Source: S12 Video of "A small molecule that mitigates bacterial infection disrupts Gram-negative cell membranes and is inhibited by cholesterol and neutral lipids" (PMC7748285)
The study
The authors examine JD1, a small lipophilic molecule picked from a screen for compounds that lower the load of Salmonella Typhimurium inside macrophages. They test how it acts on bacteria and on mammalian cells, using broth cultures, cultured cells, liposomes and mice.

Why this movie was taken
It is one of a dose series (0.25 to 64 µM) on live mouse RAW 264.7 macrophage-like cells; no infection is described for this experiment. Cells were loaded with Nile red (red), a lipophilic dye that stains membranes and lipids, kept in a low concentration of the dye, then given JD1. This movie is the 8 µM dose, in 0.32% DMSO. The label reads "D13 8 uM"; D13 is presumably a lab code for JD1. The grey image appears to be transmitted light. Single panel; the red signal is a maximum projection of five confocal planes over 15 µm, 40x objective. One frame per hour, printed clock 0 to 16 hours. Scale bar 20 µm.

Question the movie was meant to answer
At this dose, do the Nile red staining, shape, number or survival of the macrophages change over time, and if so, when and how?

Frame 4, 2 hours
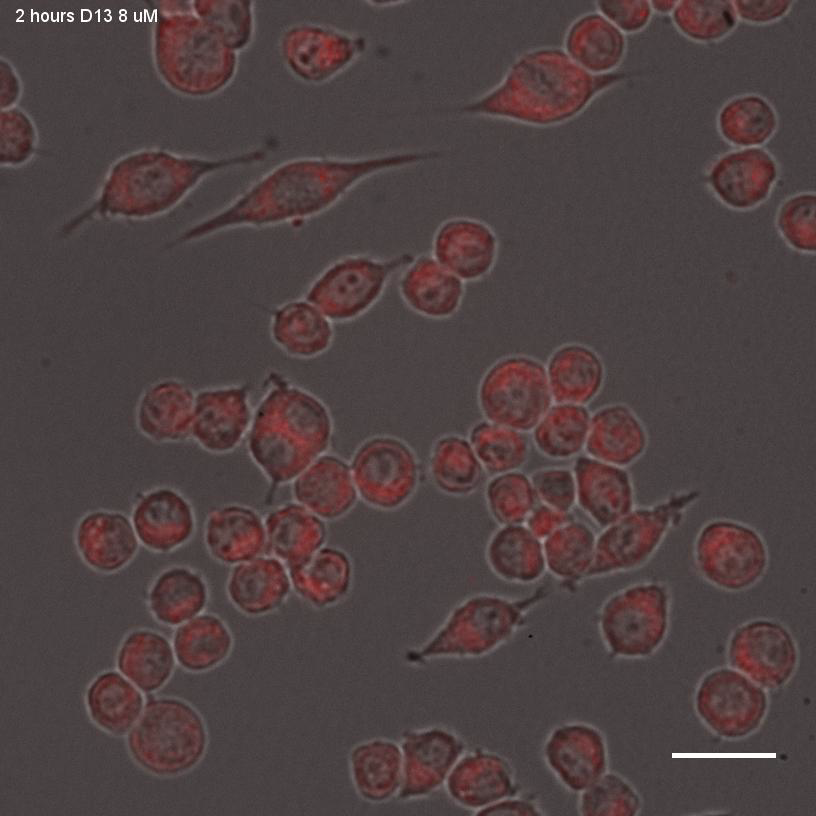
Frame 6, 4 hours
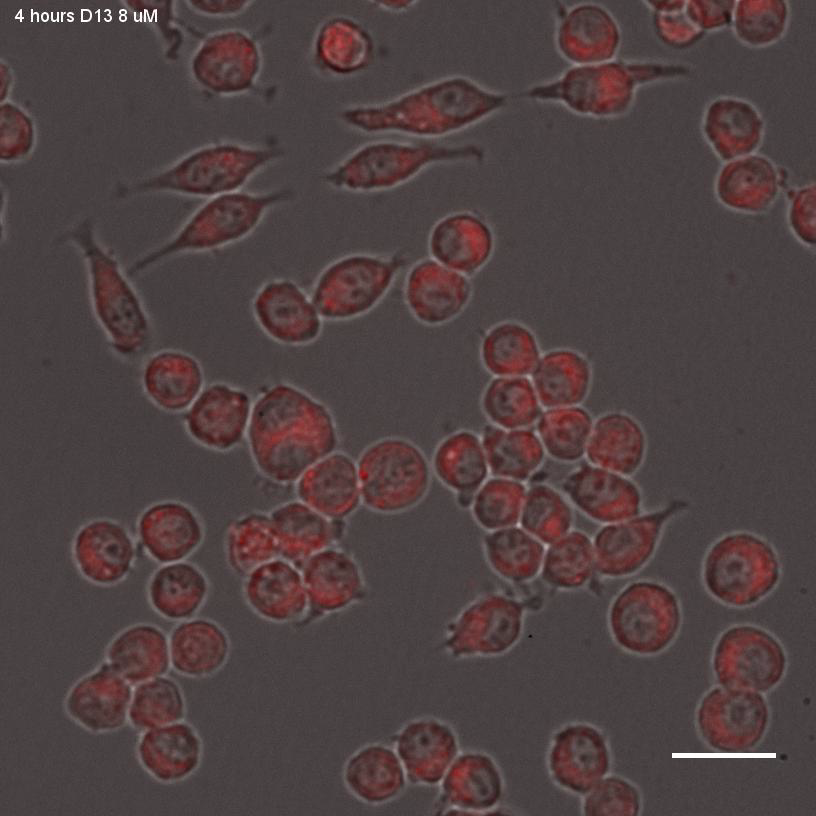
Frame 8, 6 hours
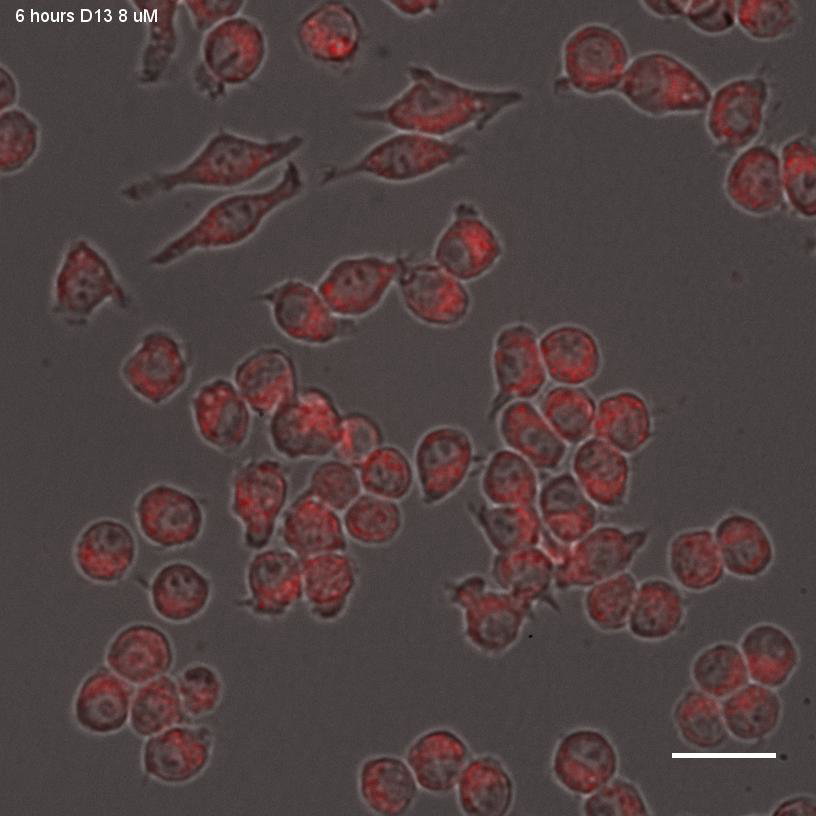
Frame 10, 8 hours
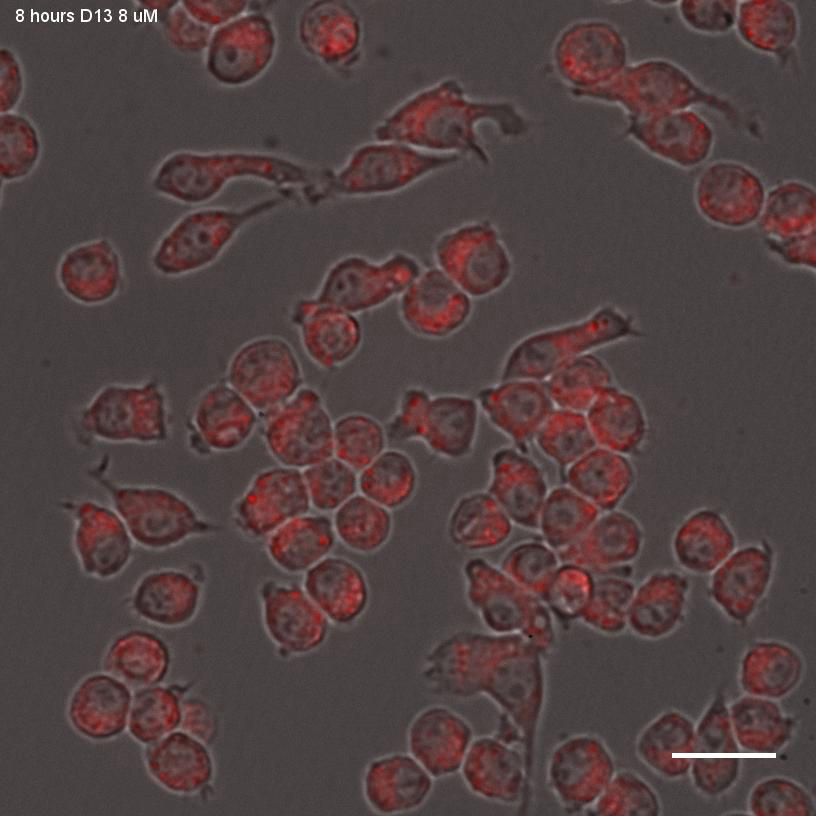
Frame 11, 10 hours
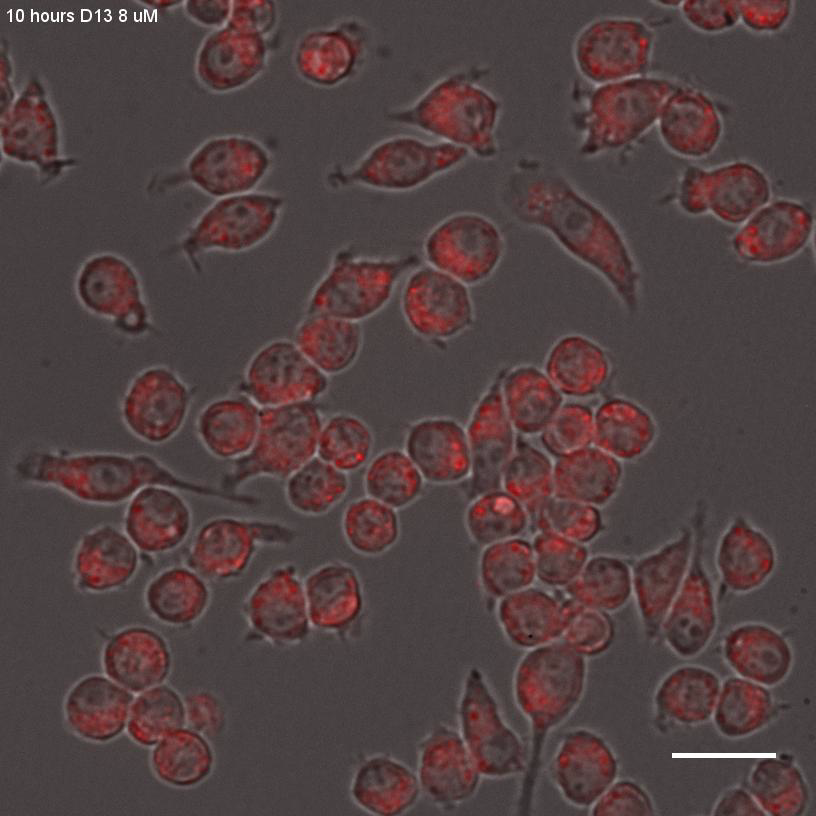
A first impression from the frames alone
Two traceable spindle daughters divide again about 12 h after birth, giving a direct cycle-length estimate under JD1. Seen: spindles at upper left divide between frames 4 and 5. Two of the resulting cells remain identifiable as a sparse, isolated pair, and four smaller cells occupy their place in frame 17. Inference: both daughters divided within the same hour, about 12 frames after birth, so at least these two completed an entire cycle with JD1 present while carrying foci. RAW 264.7 cells are known to cycle fast, so a strong delay in this lineage is unlikely. The notes had left open whether the late divisions were second cycles.

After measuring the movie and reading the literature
Some drug-treated macrophages divide again after 12 hours
In one movie at 8 µM of the compound, three of six traced macrophages born in the same hour divided again about 12 hours later while the other three did not divide before the movie ended, and no untreated movie of this kind exists to say whether that is slow or normal.

First, what could not be tested: there is no DMSO Nile red movie, and I obtained no full birth-to-division track at 0.25, 4 or 16 µM. Whether JD1 changes cycle length is therefore open.

The claim is that two cells born from the upper-left spindles divided again about 12 hours later with JD1 present. The pixels support it. The field jumps about 125 pixels between frames 3 and 4, before the births, and is then nearly still. Two lone spindles in frame 4 become four half-size cells in frame 5: 168 µm² gives 97 and 94, and 193 gives 99 and 96. All four stay in open ground and reach 144-166 µm² by frame 16. In frame 17 the neighbouring pair is replaced by four small touching cells totalling 345 µm², against 325 before. No candidate for crawling in was nearby.

Two corrections matter. The pair are not sisters: each comes from a different spindle. And a third of the four cells also divided in that last hour, though this one rests on sight, since its daughters touch neighbours and segmented to only 100 of 156 µm². The fourth did not divide. Nor did two daughters of another mother born in the same hour. So three of six traced cells divided at about 12 h (11-13 h), and three had not by the end. The figure describes the fast half, not the mean; this censoring bias is known in lineage work.

At 2 µM one of two sisters born in the same frame interval divided after about 11 h, and the other appeared undivided. Cell-covered area doubled in about 15-16 h at 8 µM, 17-19 h at 0.25 and 2 µM and 13-15 h at 4 µM, and hardly changed at 16 µM. This is one field per dose, not ordered by dose below 16 µM, and affected by crowding and migration. A strong slowing of the three dividing cells is unlikely; a mild or partial one is not excluded. The available DMSO movie is infected and crowded.

'While carrying foci' is half right: counts went from one or two at birth to five to eight before division, unevenly and with one fixed threshold, so they built up during the cycle.

The paper already says cells at up to 8 µM were alive and dividing at 16 h with puncta accumulating, and Fig 7A shows 8 µM stills. What is added is one number from six cells. The next test is a nuclear marker with a DMSO control over 40 hours or more.

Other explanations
1) Two extra cells crawled in. For: hourly frames. Against: no free candidates in frame 16, parents gone, pair area conserved, cells about half-size. About 2%. 2) The pair is not the frame 5 daughters. For: cells come close at frames 5-6 and 12. Against: any swap is within the same-age set in open ground. About 4%. 3) Lost or spliced frames falsify the interval. For: field jump at frames 3-4, even-hour clock, and Fig 7 legend says 10 min. Against: the jump precedes the birth, labels run in even pairs, and Methods, Results and video legend say hourly. About 3%. 4) JD1 mildly slows the cycle and these three are the fast tail. For: 3 of 6 undivided at the end, right-censoring, the single 2 µM value is 1 h shorter. Against: ranges overlap (11-13 h and 10-12 h), 1 of 2 was also undivided at 2 µM, area growth at 8 µM is no lower than at 0.25 µM. About 30%, not excluded. 5) Three divisions in one hour reflect JD1 acting on timing. For: same frame gap. Against: same birth hour, three of the six did not join in, no control. Under 5%.

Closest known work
Nearest: PMC7748285 (source; opened): same movie, states that cells at up to 8 µM are dividing at 16 h. Left as new: only a number, 3 of 6 traced cells with a cycle of about 12 h, and that their foci increased during it. PMC7018508 (opened, passages): cycle lengths correlate among relatives and short observation over-represents fast cells; same logic, other cells (human cancer, mouse ES), no JD1. PMC2535564 (opened, passages): time-lapse of macrophage-like cells dividing with ingested yeast or beads, most daughters alive; no cycle length or Nile red foci in the passages read. PMC5995401 (opened by keyword): RAW 264.7 stability over passages; no doubling time found. PMC6303304 and PMC3180452 (search abstracts only, not opened): cycle-duration measurement elsewhere. A RAW 264.7 doubling time of roughly 11-16 h is recalled general knowledge, not found in an opened paper.

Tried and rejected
Whole-field watershed counts were unreliable when crowded (counts fell while area rose) and were not used. The first segmentation missed dark cell parts and was replaced. Individual frame 17 daughter areas were badly split by the seeds (quartet and B2's pair), so only the quartet total is used. Plain phase correlation locked on static dust and missed the field jump; cell-based correlation found it. A 2 µM pair born at frames 6-7 appeared undivided at frame 17, after about 10 h: too short to count. An isolated 4 µM cell divides only at frames 9-10. Search for birth-to-division tracks at 0.25 µM and 16 µM gave none I could trust.

